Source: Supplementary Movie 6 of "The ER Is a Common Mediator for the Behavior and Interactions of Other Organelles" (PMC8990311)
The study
The authors image living cells of intact Arabidopsis seedlings carrying fluorescent proteins targeted to different organelles, and ask how close plastids, mitochondria, peroxisomes and the endoplasmic reticulum (ER) come to each other, for how long, and whether organelle shape or stress matters.

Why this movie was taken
It shows the ER together with the other organelles in a single cell of a triple transgenic plant. Red is the ER lumen (RFP); blue is chlorophyll autofluorescence, marking chloroplasts. The caption calls both green and yellow mitochondria, an evident slip; the related figure gives mitochondria as yellow (YFP) and peroxisomes as green (GFP), probably the GPeroxi-YMito-RER line. Yellow comes from overlapping green and red channels. Single-panel confocal time-lapse, about 117 frames. The caption's 39 s appears to be playback time; the methods give one frame per 1.935 s, so real duration is probably nearly 4 min, but no clock is printed. Scale bar 10 µm. Tissue, and whether this cell was exposed to high light, are not stated for this movie.

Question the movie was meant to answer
How are chloroplasts, mitochondria and peroxisomes positioned relative to one another and to the ER, and how does this change over time?

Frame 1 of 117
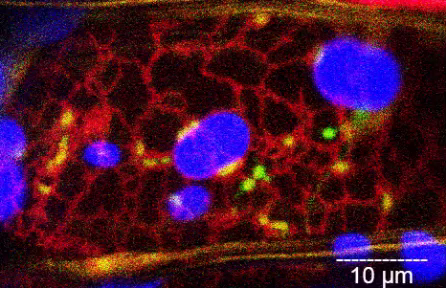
This appears to be the thin cortical cytoplasm of an elongated, probably epidermal, cell, where organelles share a narrow layer between plasma membrane and vacuole. The ER lumen marker outlines a polygonal network of tubules joined at three-way junctions, with a few denser patches that may be small sheets. In other plant cells, myosins on actin keep this network remodelling and carry mitochondria and peroxisomes, while bulky chloroplasts move less. The three energy organelles also share metabolism: photorespiration passes glycolate from chloroplast to peroxisome, then glycine to mitochondrion, so proximity could ease exchange. The movie asks whether such neighbours stay together or merely meet, and how the ER arranges them.

At the start, the ER is an open, intact mesh wrapping the chloroplasts, which range from about 4 to 10 µm long. Mitochondria are mostly short rods and dots along ER strands, arguing against a widely fused, elongated state. Two apparent mitochondria lie flattened against opposite sides of the central chloroplast, and a pair of peroxisomes sits just off its edge. Another peroxisome occupies an ER mesh near the largest chloroplast, whose underside already carries a more diffuse GFP signal, probably a peroxisome partly out of focus. GFP, YFP and RFP overlap makes some identities provisional, and adjacency at this resolution does not prove membrane contact.

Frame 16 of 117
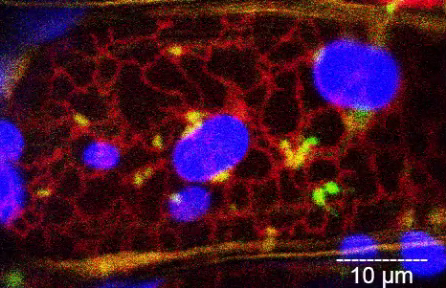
Chloroplasts act as near-stationary landmarks while smaller organelles either stay against them or pass by. Over roughly 29 s, the mitochondria on opposite sides of the central chloroplast remain in place, and another joins the upper one by the end. A mitochondrion-like signal also persists on the small chloroplast below. By contrast, a mitochondrion reaches the other small chloroplast, appears to cross its face and leaves within about 15 s, though it could lie above or below it.

Peroxisomes split the same way. One holds position beneath the largest chloroplast throughout, with a faint GFP thread, perhaps a peroxule (a thin peroxisome extension), running from it along an ER strand. The one from the nearby ER mesh passes this resident and comes to lie beside a newly gathered mitochondrial cluster. The pair leaves the central chloroplast but stays together, travelling about 8 µm. Such selective travel probably reflects myosin-driven transport on actin, with tethering or trapping holding the residents; none of these is labelled.

The ER stays continuous while its polygons rearrange; a dense patch near the small chloroplast thins and another forms beside the central one. The mesh therefore remodels around even the long-lived neighbours.

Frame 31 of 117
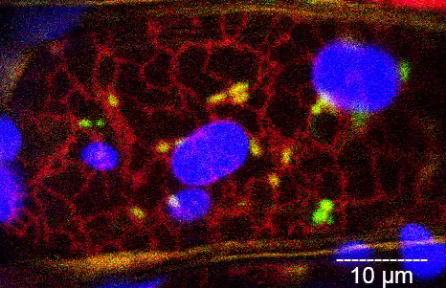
Many chloroplast neighbours prove to be temporary. The mitochondrion beneath the central chloroplast, a resident through the earlier interval, leaves within about 4 s, while mitochondria along the upper edge appear to slip around to the opposite end, so contact with the chloroplast may outlast any one position on it. The signal on the small chloroplast below stays put for nearly a minute in all, a better candidate for tethering, though simple trapping would look the same.

The largest chloroplast gains neighbours. A peroxisome arrives from the upper cell edge, reaches its far side by about frame 19 and then stays within 1 to 2 µm, while the one beneath it has not moved. Mitochondria regroup too: the cluster beside the peroxisome loosens, some members reaching the largest chloroplast and settling there from about frame 23, while another cluster assembles from separate arrivals and then shifts as a group. This shows gathering, not proven fusion. The travelling peroxisome pair slows, moving only about 2 µm. Two other probable peroxisomes appear near the left small chloroplast, one perhaps after crossing the face of the central one.

ER polygons are redrawn throughout, and several mitochondria move along ER strands, probably because both follow the same unlabelled actin tracks.

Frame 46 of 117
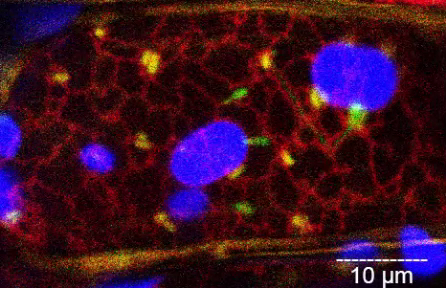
Peroxisomes are now the liveliest neighbours, changing shape as well as place. The one held at the far edge of the largest chloroplast for some 40 s slides around the rim toward the resident that stays below it, stretches into a streak, then leaves. What looks like the same peroxisome travels about 12 µm in 8 s and ends against the central chloroplast. From the resident, a faint GFP thread runs down one ER strand to a junction and appears to continue up another. It could be a peroxule; in Arabidopsis these extend and retract along ER tubules (PMC3721060). Fast movement during a scan can also smear organelles, but the resident is still. The travelling pair is no longer recognisable as a pair.

Mitochondria differ too. The one at the end of the central chloroplast slips to its underside without visibly leaving, while those opposite detach; one stays beside the largest chloroplast. The supposed tethered resident on the small chloroplast shifts off its face by the end, after some 85 s, so any hold was reversible. A cluster jumps about 10 µm in 4 s, then slows and loosens into distinct units, favouring aggregation over fusion. ER polygons keep reshaping around them all.

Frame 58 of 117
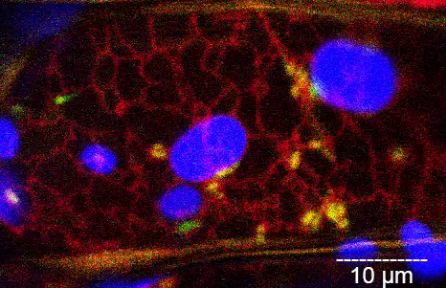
Chloroplast surfaces act as stopping places in moving traffic, and a neighbour can slide without letting go. Over about 23 s the mitochondrion under the central chloroplast never leaves and spreads along its edge, though a second mitochondrion joining it would look similar. The resident peroxisome of the largest chloroplast, fixed beneath it for about 100 s, starts around frame 52 to slide along the rim toward its side, covering roughly 5 µm in 12 s while the chloroplast's outline hardly turns. A mitochondrion that had shared this rim for about a minute moves up and off it at about the same time. Another peroxisome travels about 7 µm in 12 s, then stays beneath the small lower chloroplast for the remaining 12 s, consistent with capture or simple trapping. One near the central chloroplast instead speeds away, probably on actin, stretching as it goes.

The GFP thread linked to the resident recurs along the same ER strands, favouring a peroxule over scan smear. From about frame 54, mitochondria appear along this ER-lined route, and others bunch near the cell's lower edge, suggesting a shared track. A dense ER patch between the two large chloroplasts persists while nearby polygons reshape.

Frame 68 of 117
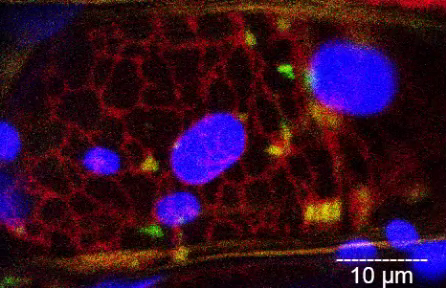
Organelle neighbours separate and reassemble within seconds. The mitochondrion under the central chloroplast leaves the underside within 4 s; mitochondria then appear at its end and move off along an ER strand, leaving the surface almost bare, though whether the resident is among them is unclear. The peroxisome below the small chloroplast stays about 6 s more, then drifts roughly 4 µm away, so any capture was reversible.

The peroxisome that had sped away from the central chloroplast apparently reverses and runs toward the largest one, about 24 µm in 8 s, with steps of up to 9 µm in 2 s. It then stops about 3 µm short and holds for some 10 s, its thin GFP tail pointing at the rim peroxisome; the two signals briefly merge before it backs off about 1 µm. This looks like fast, probably myosin-driven transport giving way to an encounter through a peroxule, while the rim peroxisome stays on its chloroplast.

The two mitochondrial clusters near the cell edge pack into one block about 4 µm long and hold for 10 s. Internal divisions remain visible, favouring packing over fusion. ER polygons reshape nearby, and a thicker strand develops below the largest chloroplast, where mitochondrial signal collects.

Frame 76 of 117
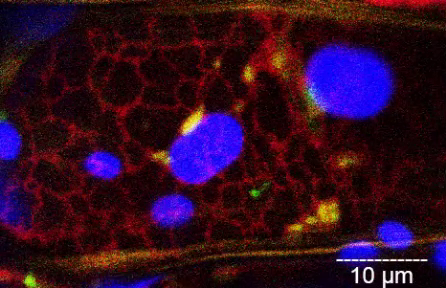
A mitochondrion now passes between two chloroplasts, keeping near one surface or the other for most of the way. It starts near the cell edge, crosses or underlies the small lower chloroplast, bridges the gap to the central one, then glides around its end onto the upper edge, lying flattened there: roughly 13 µm in 14 s. Actomyosin probably drives it, with any surface hold loose enough to slide. A second mitochondrion closes a 1 to 2 µm gap to the same end.

One peroxisome darts about 18 µm in 10 s, then slows; its tail persists, favouring a peroxule over scan smear. The runner that backed off the rim peroxisome next overlaps the face of the largest chloroplast and may emerge beyond, so that meeting was perhaps a passing. The rim peroxisome stays.

The mitochondrial block unpacks into a clump and separate small units, strengthening packing over fusion. Nearby, a dense ER patch carrying mitochondria disperses while another forms nearer the upper edge, leaving an enlarged polygon.

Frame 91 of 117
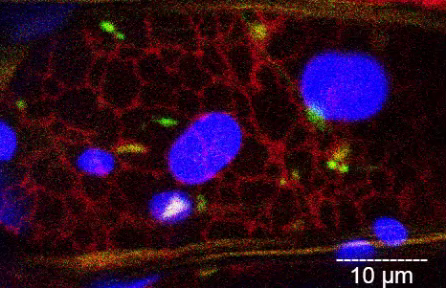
A mitochondrion swaps one chloroplast for another, so neighbours can be exchanged as readily as lost. The one flattened on the central chloroplast's upper edge stays about 6 s more, then appears to retrace its route, bridging to the small lower chloroplast within 4 s and lying across its face for the remaining 15 s or so. A peroxisome settles within 1 to 2 µm, bringing all three organelles together, by tethering or shared trapping. The second mitochondrion leaves too and parks along an ER strand by the left small chloroplast.

Another peroxisome appears to cross the central chloroplast without stopping, covering about 17 µm in 20 s. The rim peroxisome instead stays on the largest chloroplast, as it has since the start, about 174 s ago, and is now creeping back toward the underside; its GFP thread lies along an ER strand again. Two peroxisomes converge, linger together and are joined by a mitochondrion, probably from the largest chloroplast.

The mitochondrial block shrinks stepwise until almost gone, through dispersal or drift out of focus. The ER mesh is partly redrawn, but some large polygons persist.

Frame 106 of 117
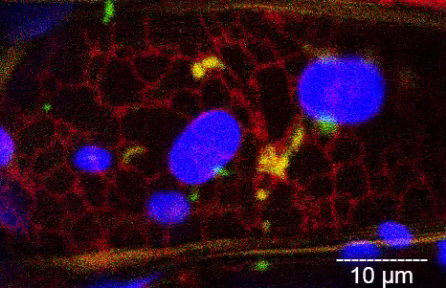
Mitochondria now converge from separate routes onto an ER junction. After entering from near the upper cell edge, some move along ER-lined strands on either side of a long polygon between the two large chloroplasts. By the end they form a compact clump, about 3 to 4 µm across, where these strands meet, while two others linger farther up. Shared, probably actin-guided tracks could deliver them there, but the packed signal does not prove fusion.

The three-organelle group at the small lower chloroplast breaks up: its mitochondrion slides to the edge within 4 s and is gone by 10 s, yet the peroxisome stays nearby. Staying therefore does not require that mitochondrion. The converged peroxisomes part from theirs too, travel about 11 µm, and one ends against the central chloroplast.

The rim peroxisome shifts slightly but stays on the largest chloroplast, making it the strongest candidate for tethering. The parked mitochondrion bends in place, probably following the reshaping ER.

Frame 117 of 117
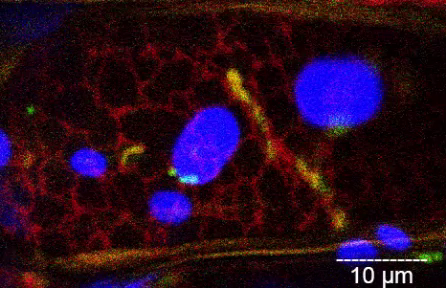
The mitochondrial clump comes apart by streaming out along one ER strand, so the junction was a stopover. It stretches as early as frame 107, when a leading mitochondrion heads out toward the cell edge, briefly compacts, then elongates for good from about frame 111, and the mitochondrion near the largest chloroplast appears to join it. The two lingering farther up start down the same strand only in the last 4 s. By the end, mitochondria form a roughly 20 µm line toward the cell edge. Gaps and uneven brightness favour a file of organelles over one fused tubule. ER lumen signal thickens along this line, suggesting that ER and mitochondria are drawn onto a shared, probably actin-based, track.

Peroxisomes gather instead at the central chloroplast: one apparently slides about 4 µm around its underside, and the one near the small lower chloroplast seems to join it, ending that long stay. The rim peroxisome ends back beneath the largest chloroplast, dimmer but apparently never detached in about 224 s. The parked mitochondrion also stays. Proximity here thus ranges from seconds-long encounters to an association as long as the movie, within an ER that keeps remodelling; true contact remains unproven.

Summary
In this cell's thin cytoplasm, slow chloroplasts serve as stopping places for mobile mitochondria and peroxisomes, within an ER mesh that keeps remodelling. The chloroplasts creep only about 1 to 3 µm in roughly 224 s, while smaller organelles can travel 10 µm or more in seconds (one peroxisome about 24 µm in 8 s), probably by unlabelled actomyosin.

At 0 s, mitochondria flank the central chloroplast; one leaves by about 39 s. The apparent mitochondrion on the small lower chloroplast stays about 85 s. One probable peroxisome stays on the largest chloroplast for the whole movie: beneath it until about 100 s, then around the rim to its side by about 120 s, and slowly back beneath it by 224 s. A second peroxisome stays at the same chloroplast for only about 40 s.

Mitochondria repeatedly gather and disperse, packing into a block at about 130 s and forming a line of about 20 µm at 224 s. Around 174 s, a mitochondrion crosses the small chloroplast with a peroxisome alongside; this trio separates within seconds. The ER mesh stays continuous but is redrawn; its signal dims steadily by over a third while staying sharp, so bleaching is more likely than loss of ER.

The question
Partly answered. The three organelles share an ER-lined layer, and proximity is dynamic: most encounters last seconds, some a minute or so, and one the whole movie. Frames 1 to 46 show a long mitochondrial stay and its end, frames 1 to 117 the persistent peroxisome, frames 76 to 106 a mitochondrion changing chloroplasts and a brief trio, and frames 106 to 117 mitochondria gathering, then filing along thickened ER.

One optical plane cannot separate contact from overlap or tethering from trapping. YFP/GFP overlap and crossing paths make some identities uncertain. One cell with unstated light exposure cannot show whether stress matters, and no metabolite exchange is measured.

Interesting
1. Neighbours slide around chloroplasts without visibly leaving, notably the rim peroxisome, which travels about 8 µm around the edge in 23 s. The chloroplast's outline turns only a few degrees meanwhile, which argues against simple in-plane rotation and leaves a mobile tether or confinement by the ER. In other Arabidopsis cells a peroxisome stayed with its chloroplast even as the chloroplast rotated (PMC4740372). Quite sure of the sliding, unsure of the cause. Optical-trap pulling, fast 3D imaging and actin depolymerisation would help separate these.

2. Mitochondria pack, unpack and finally file along one strand where ER signal thickens. Such gatherings could let mitochondria meet and exchange contents before dispersing. Quite sure of the grouping; fusion is undemonstrated. Photoconverting one mitochondrion's matrix would reveal mixing, and an actin marker with myosin mutants would test the shared track.

3. A thin GFP thread leads from the rim peroxisome along ER strands, recurring on the same lines from the first seconds to about 190 s, and moving peroxisomes carry tails, one pointing at the rim peroxisome for about 10 s. These could be peroxules extending a peroxisome's reach along the ER, as seen elsewhere (PMC3721060). Moderately confident for the recurring thread, which scan smear cannot explain, less for the moving tails; spectral bleed-through remains possible. Faster spinning-disk imaging with a separate peroxisomal membrane marker, before and after high light, would test this.

